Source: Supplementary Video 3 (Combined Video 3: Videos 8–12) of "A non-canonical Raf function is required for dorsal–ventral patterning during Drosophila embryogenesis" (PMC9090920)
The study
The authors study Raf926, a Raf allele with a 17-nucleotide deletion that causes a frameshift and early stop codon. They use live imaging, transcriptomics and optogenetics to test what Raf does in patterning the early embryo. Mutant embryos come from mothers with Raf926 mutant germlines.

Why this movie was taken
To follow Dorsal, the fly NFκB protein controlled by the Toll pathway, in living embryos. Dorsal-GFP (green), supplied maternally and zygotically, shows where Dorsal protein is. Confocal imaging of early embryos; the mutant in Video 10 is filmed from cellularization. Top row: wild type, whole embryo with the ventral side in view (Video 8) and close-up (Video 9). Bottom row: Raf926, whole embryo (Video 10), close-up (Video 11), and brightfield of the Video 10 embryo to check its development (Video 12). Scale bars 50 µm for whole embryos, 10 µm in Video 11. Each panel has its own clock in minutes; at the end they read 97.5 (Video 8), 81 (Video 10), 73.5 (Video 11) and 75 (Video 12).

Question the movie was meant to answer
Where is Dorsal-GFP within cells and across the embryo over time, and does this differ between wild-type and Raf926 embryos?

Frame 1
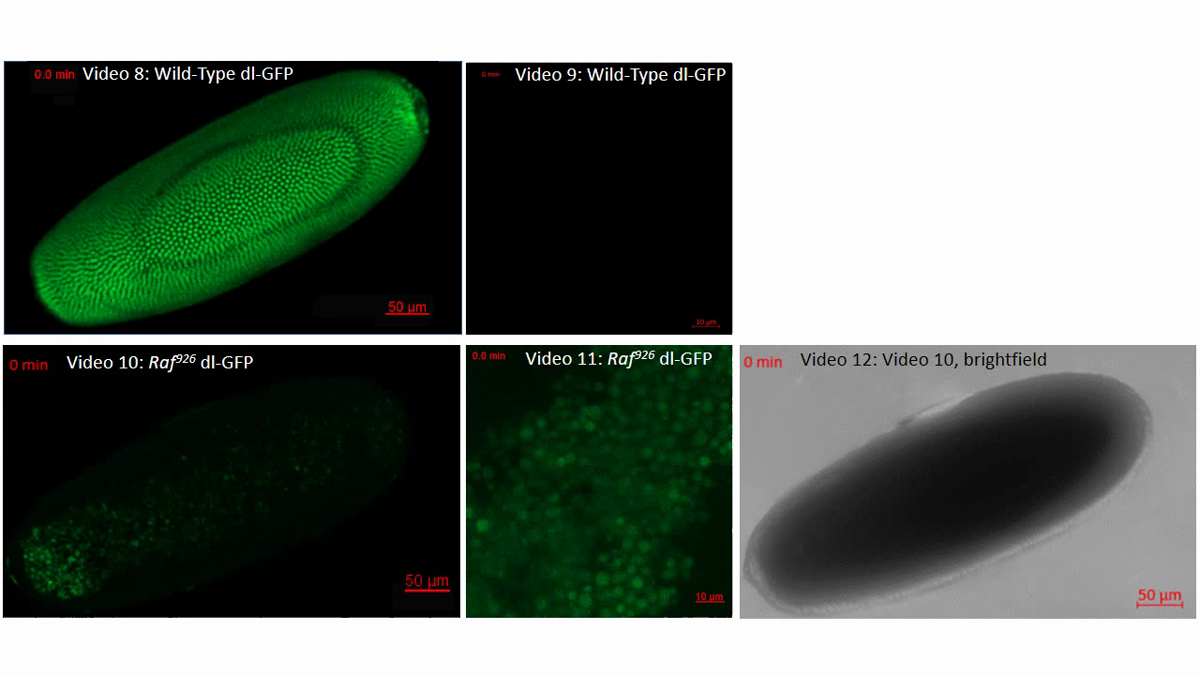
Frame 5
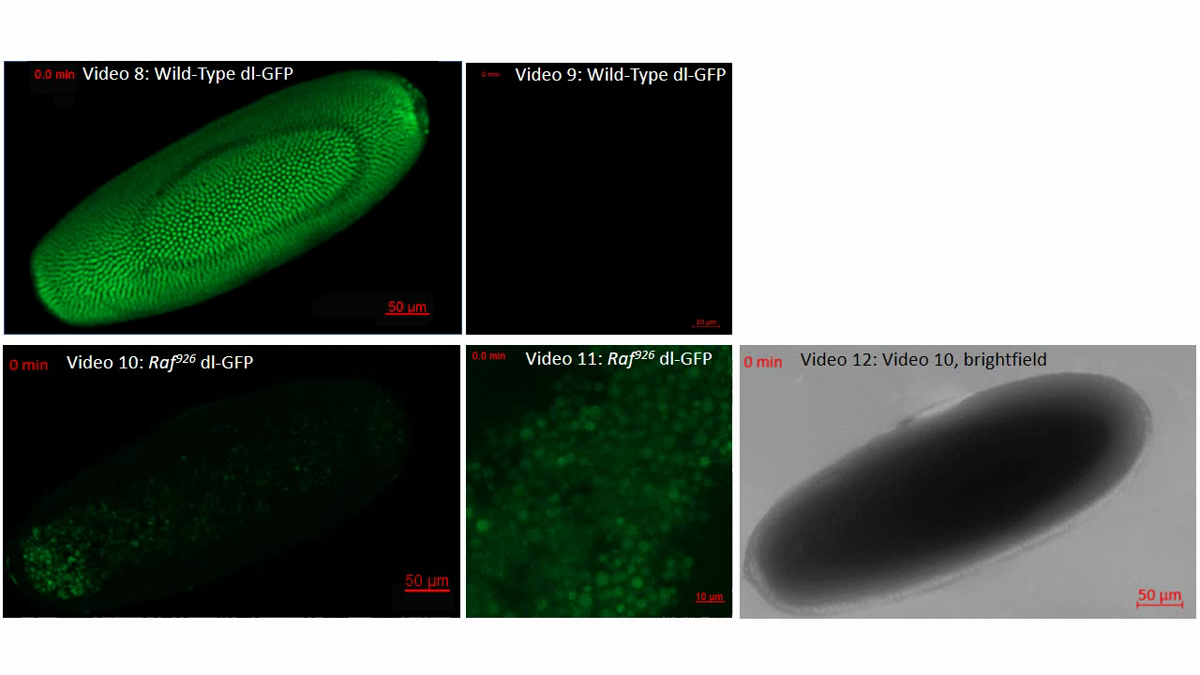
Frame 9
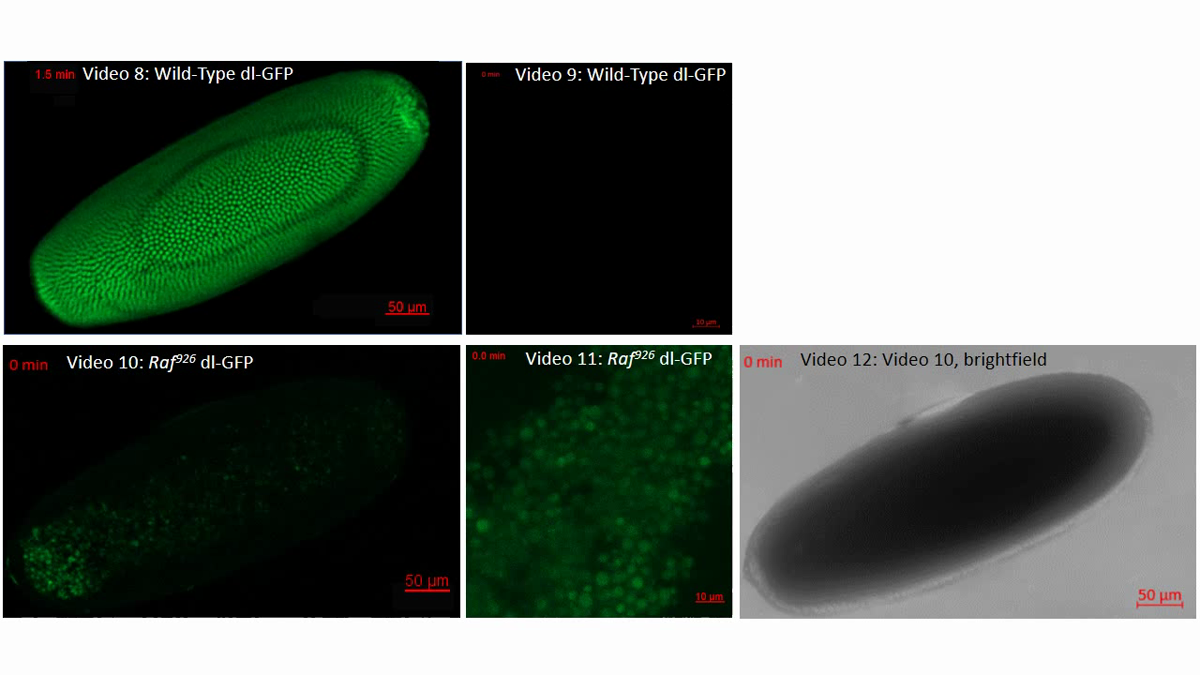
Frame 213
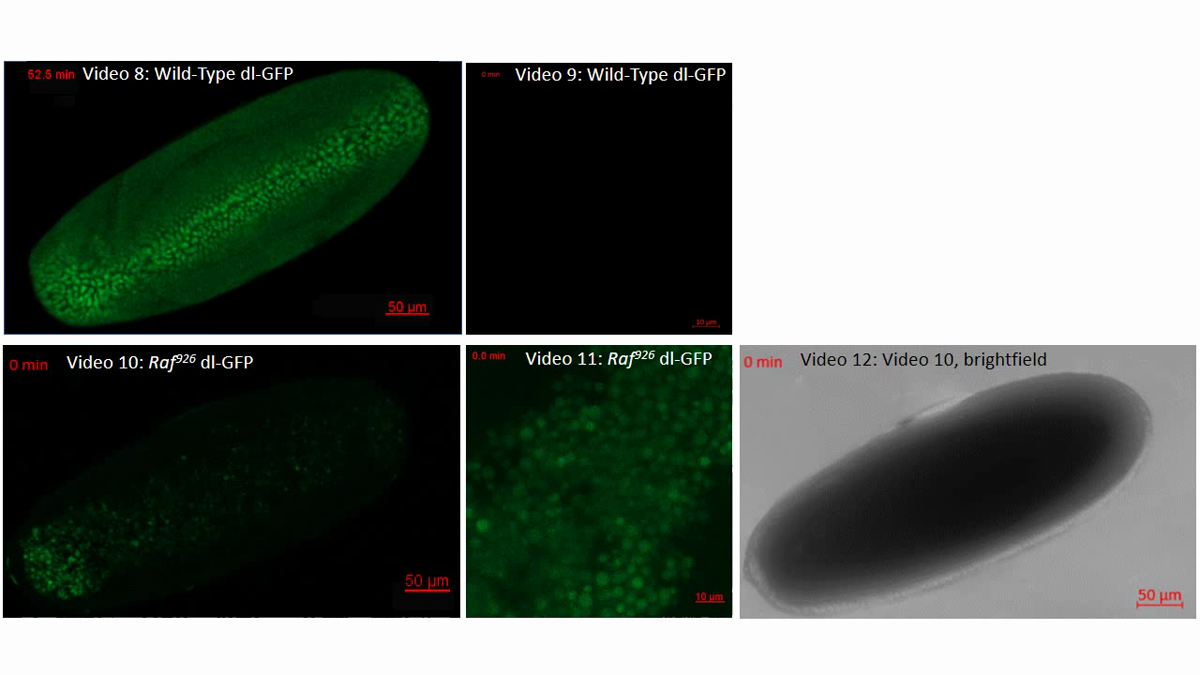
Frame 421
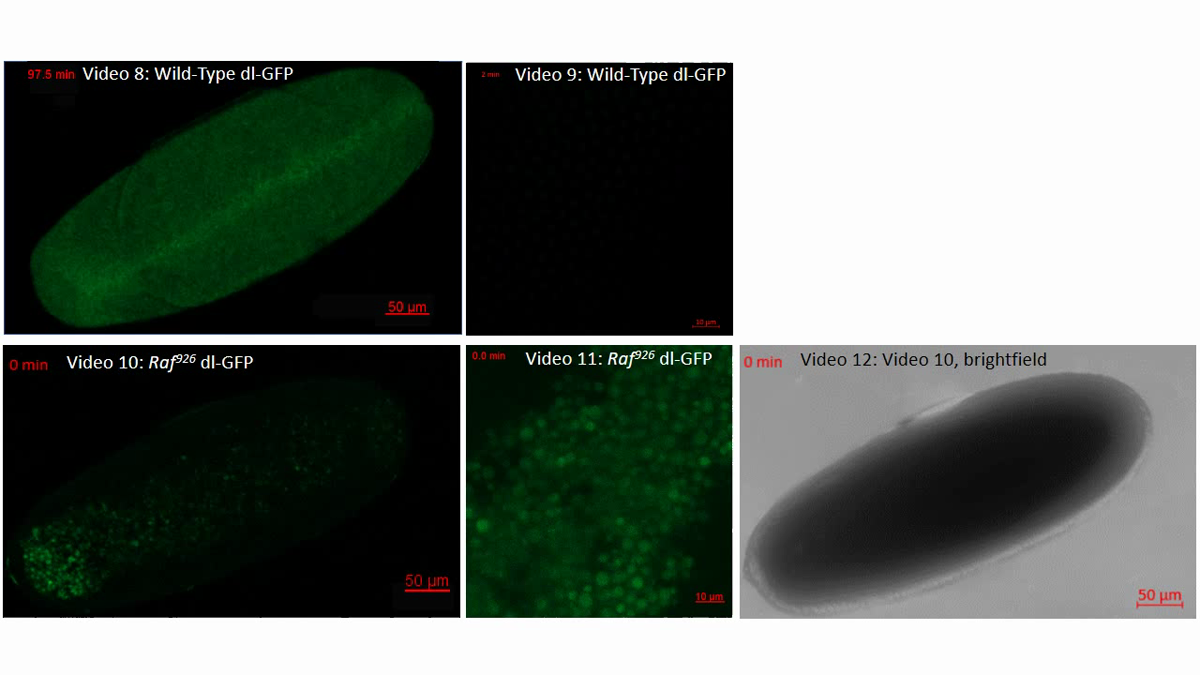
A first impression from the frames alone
Raf926 cortex seems to lack the diffuse Dorsal-GFP pool as well as nuclear Dorsal. Seen: wild-type flanks stay clearly fluorescent when Dorsal-GFP is diffuse, and the whole wild-type surface is still bright at 97.5 min after nuclear contrast is gone. The Raf926 cortex is close to black throughout, and the brightest signal is deeper bodies that are probably yolk. Established: when Toll signalling fails, Cactus holds Dorsal in the cytoplasm, so diffuse signal should remain. Inference: retention alone does not predict such a dim cortex. Low Dorsal-GFP supply, instability, absence of the transgene or maternal contribution, or simply lower gain or a deeper focal plane fit better. My earlier reading of failed release covers only part of what is seen.

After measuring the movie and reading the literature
Mutant embryo shows yolk glow, no visible Dorsal-GFP
In the one whole mutant embryo filmed, the cell layer shows almost no Dorsal-GFP and what glows is probably yolk, but the paper's own antibody staining shows plenty of Dorsal in mutant cells, so the darkness more likely reflects the reporter or the imaging than lost Dorsal.

Without Toll signalling, Cactus should hold Dorsal in the cytoplasm: nuclei go dark but the cell layer keeps glowing. The first reader noticed that the live Raf926 embryo does not glow.

Untested first: there is no matched-settings sibling, GFP-free Raf926 embryo, genotype or blot, so the cause stays open. The sample is one whole embryo per genotype and one mutant close-up.

The pixels agree. At frame 1, 4 of 120 mutant rim tiles reach half the wild-type diffuse level; in wild type 157 of 157 do, and 151 of 153 at frame 400, when nuclear contrast is gone. Later mutant frames give up to 31 of 170, probably because yolk enters the mask. The mutant flank reads 8-9 at frame 1, so it is dim, not empty. Frames 1 to about 640 of Video 10 are one held image.

What glows is probably yolk. Video 11 bodies are about 3 um, uneven and packed, unlike ordered nuclei. Similar bodies appear with another reporter, and the paper calls its Raf926 twist-GFP signal 'only yolk autofluorescence'. Against this, Fig. 6A shows little inner glow and my texture test did not separate yolk from wild-type surface.

The movie does not support a missing Dorsal pool. Antibody staining shows strong, uniform cytoplasmic Dorsal with dark nuclei in Raf926 (Fig. 4). That contradicts general loss or instability, and supports the authors' nuclear exclusion without this movie. The Dl/Dif transcript node is up (combined node, mixed ages).

That leaves reporter and imaging. Mutant mothers carried at most one Dorsal-GFP copy; wild-type copy number is not stated. One copy against two gives about half amplitude, so dose alone does not explain a five- to ten-fold gap. Cortex dimmer than yolk in one image argues against low gain alone, but Video 8 shows no yolk for comparison, so gain plus depth stays open. Brightness is uncalibrated: wild-type Video 8 dims while Video 9 brightens. Inference: reporter absent or weak about 45%, settings or depth about 38%, specific loss of the fusion about 8%.

The supplement prints the stills but comments only on nuclear signal. The caution left is modest: Videos 10 and 11 could look much the same without reporter, so they cannot alone show exclusion; Fig. 4 does. The nearest dose study is PMC7162545; I found no paper on reduced Dorsal-GFP in Raf mutants.

The observation is confirmed. The reader was right that retention is not enough and supply or imaging fits; low or unstable Dorsal itself is not supported.

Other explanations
(a) Gain or display scaling with normal reporter: about 20%, part of the 38%. For: settings incompletely reported, panels inconsistent. Against: cortex is below the inner bodies in one panel, which gain alone would not produce if wild-type cortex outshines yolk; that premise is untested live. (b) Different focal plane: about 18%, part of the 38%. For: Video 10 shows the interior, Video 8 the surface. Against: the rim is in the same image and still dim; antibody mid-sections keep a rim (Fig. 4G, J), though fixed stain does not show live autofluorescence. (c) Specific loss of the Dorsal-GFP fusion in Raf926 (loading or stability): about 8%. For: the gap exceeds two-fold; the paper's introduction mentions NF-kB degradation on sequestration. Against: endogenous Dorsal is abundant by antibody; the Dl/Dif node is up (S. Fig. 3C), though combined and from mixed 0-12 h embryos. (d) General loss of Dorsal protein: about 2%, contradicted by Fig. 4. (e) Plain cytoplasmic retention imaged normally: about 5%; explains lost nuclear contrast, not the dim cortex. Remainder, about 2%, is unlisted causes.

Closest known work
Nearest: PMC9090920 (source, opened): same stills plus antibody evidence of cytoplasmic Dorsal; what is left is only the caution that the live mutant panels show no clear reporter signal. PMC7162545 (opened, passages): live Dl-GFP at 1, 2 and 4 maternal copies, 1x:2x amplitude 0.5 +/- 0.1; wild-type Raf; the movie's gap is larger. PMC11330768 (opened, passages): review restating 'Dorsal is cytoplasmic in this mutant' and mentioning a proposed S312 role in Dorsal stability; nothing on live dimness in those passages. PMC11993255 (opened, passages): light-exported tagged Dorsal leaves nuclei dimmer than cytoplasm; wild-type Raf; a tagged cytoplasmic pool can be seen. PMC8189453 and PMC4400154 (search only): Dorsal/Cactus models, no Raf in the openings. No paper found on reduced Dorsal-GFP in Raf mutants in 5 searches.

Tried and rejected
Absolute intensity across panels as a measure of Dorsal: rejected, wild-type panels change in opposite directions. Mutant upper flank (yolk enters) and wild-type upper flank (missed embryo) patches dropped; edge profiles and rim tiles used. Texture as a yolk marker: inconclusive, wild-type late surface 2.5-2.8 against mutant mid bodies 3.1. Later-frame rim tiles (up to 31 of 170 at or above 24) went against a uniformly dark rim, probably from yolk in the mask. Video 11 bodies as nuclei: rejected on size spread and packing. Video 14 as a cortex-to-yolk control: too noisy. Video 20 frame 1: rim 40 against a 90th percentile of about 93 further in, a higher rim-to-yolk ratio than Video 10, but reporter content and scaling unknown. Video 17 frame 1 is nearly uniform, unexplained, and shows a Raf926 cortex can be visible. Fixed-stain intensity was not quantified. My earlier statement that wild-type live images show cortex brighter than yolk was withdrawn: Video 8 shows no yolk.

